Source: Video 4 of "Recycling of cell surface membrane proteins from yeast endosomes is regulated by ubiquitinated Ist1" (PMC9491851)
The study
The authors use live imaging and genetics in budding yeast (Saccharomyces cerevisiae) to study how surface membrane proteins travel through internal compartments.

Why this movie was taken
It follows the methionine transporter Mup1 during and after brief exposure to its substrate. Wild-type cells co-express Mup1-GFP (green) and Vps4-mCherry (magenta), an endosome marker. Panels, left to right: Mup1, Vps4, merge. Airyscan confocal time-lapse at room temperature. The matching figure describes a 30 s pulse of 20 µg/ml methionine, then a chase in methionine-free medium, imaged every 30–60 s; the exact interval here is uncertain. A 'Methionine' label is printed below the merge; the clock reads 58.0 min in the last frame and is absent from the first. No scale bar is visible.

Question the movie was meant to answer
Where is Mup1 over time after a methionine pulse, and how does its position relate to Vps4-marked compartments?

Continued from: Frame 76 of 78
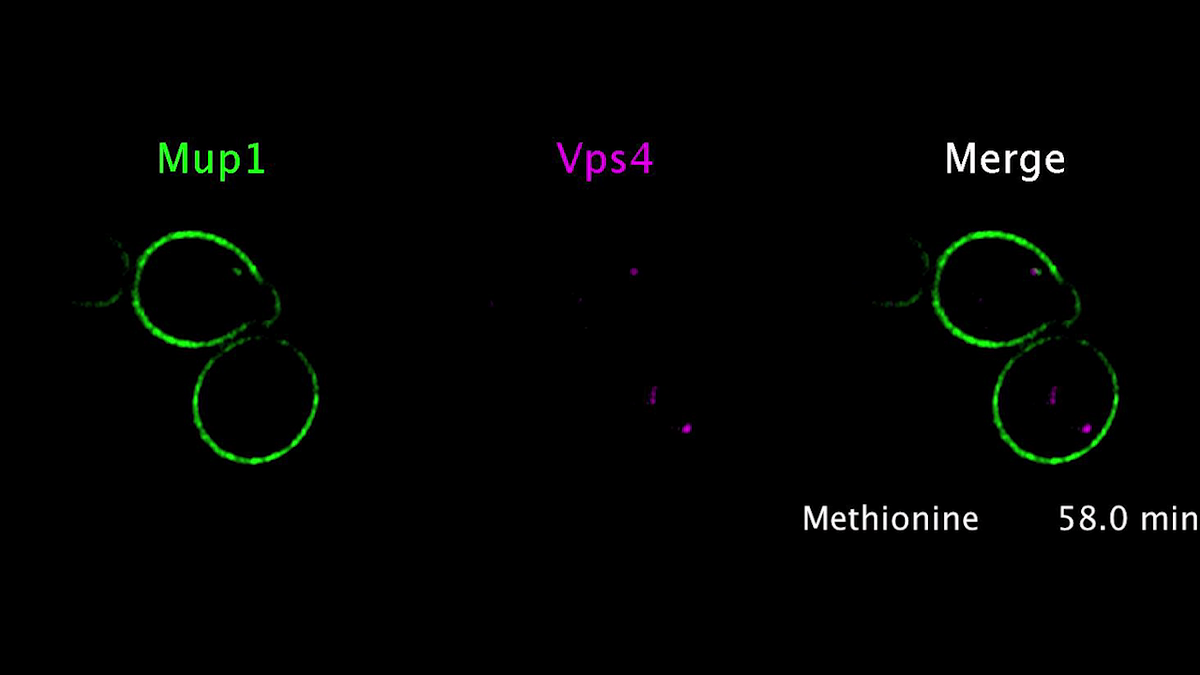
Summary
Yeast cells import methionine through Mup1 and limit uptake by removing it from the surface. From other work, methionine transport lets Art1-Rsp5 ubiquitinate Mup1, driving endocytosis; endosomal Mup1 is then either recycled or sorted by ESCRTs into the vacuole. At the start, both cells hold nearly all detectable Mup1 in an uneven surface pool. By 2-6 min faint internal spots appear, some overlapping Vps4 and some not. The upper cell's internal Mup1 peaks at 8-10 min and is weak by 14 min, but appears again at intervals, including a bright Vps4-overlapping punctum at 30 min. The lower cell takes in several times less, peaks at about 12 min and loses visible endosomal Mup1 by 20 min. From 32 min Vps4 endosomes are mostly free of Mup1, apart from traces and a small punctum in the upper cell at 58 min. Surface Mup1 stays dominant, although both rims dim by about 30% by the end, through bleaching, focus, dilution or some loss. No diffuse vacuolar GFP appears, which is compatible with recycling, but the display sets the interior to black, so a faint haze would be hidden. Meanwhile the upper cell carries a Mup1-poor bud, which widens by about a quarter from 14 to 30 min while its open neck closes from view.

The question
The movie answers this partly. Mup1 stays mainly at the plasma membrane, while a small fraction passes transiently through the interior. That fraction partly overlaps or abuts Vps4 compartments, clearly at 6 min (frame 11) and most strongly at 30 min (frame 41). Vps4 persists largely without Mup1 at 46 min (frame 61); limited overlap returns at 58 min (frame 76). Mup1 therefore visits Vps4 endosomes without accumulating there. By contrast, in a companion movie of Mup1 and Vps4 at short intervals, bright internal Mup1 keeps building up, partly over Vps4, to the end at about 11 min; its methionine exposure may differ. The movie does not show where cleared Mup1 goes: no return carrier is seen, and minor vacuolar delivery could be missed. Two main cells, one plane, 2 min steps and uncertain pulse timing limit the answer.

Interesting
1. The two cells clear Mup1 from endosomes at different times, about 20 versus 32 min. The slower one, which took in more, is budding, while the other shows no bud in this plane, so cell-cycle stage or methionine uptake might set the load. Confidence is low, with one cell of each kind; many cells could be imaged in 3D with a cell-cycle marker.

2. The upper cell's surface patch at 52-56 min disappears as a Mup1 spot appears beside Vps4 at 58 min. Vps4 already lay under this flank at 48 min, and a similar patch with some Vps4 sat there at 16-18 min, so endosomes may repeatedly lodge at one stretch of membrane and collect or return Mup1 there. The events may also be unrelated. Confidence is low. Fast 3D imaging with an eisosome marker (Pil1) and an endocytic marker (Abp1) could distinguish these.

3. The bud's membrane stays far poorer in Mup1 than its mother's, even while the neck is open at 14-26 min. A diffusion barrier at the neck, new membrane diluting Mup1, or strong local endocytosis could each cause this. Confidence is high that it is a bud, moderate that its membrane is Mup1-poor, because focus may add to the dimness, and low for the cause. Closure of the neck at 28-34 min could be cytokinesis or drift out of plane. Z-stacks with a septin marker and a uniform membrane marker would test this.

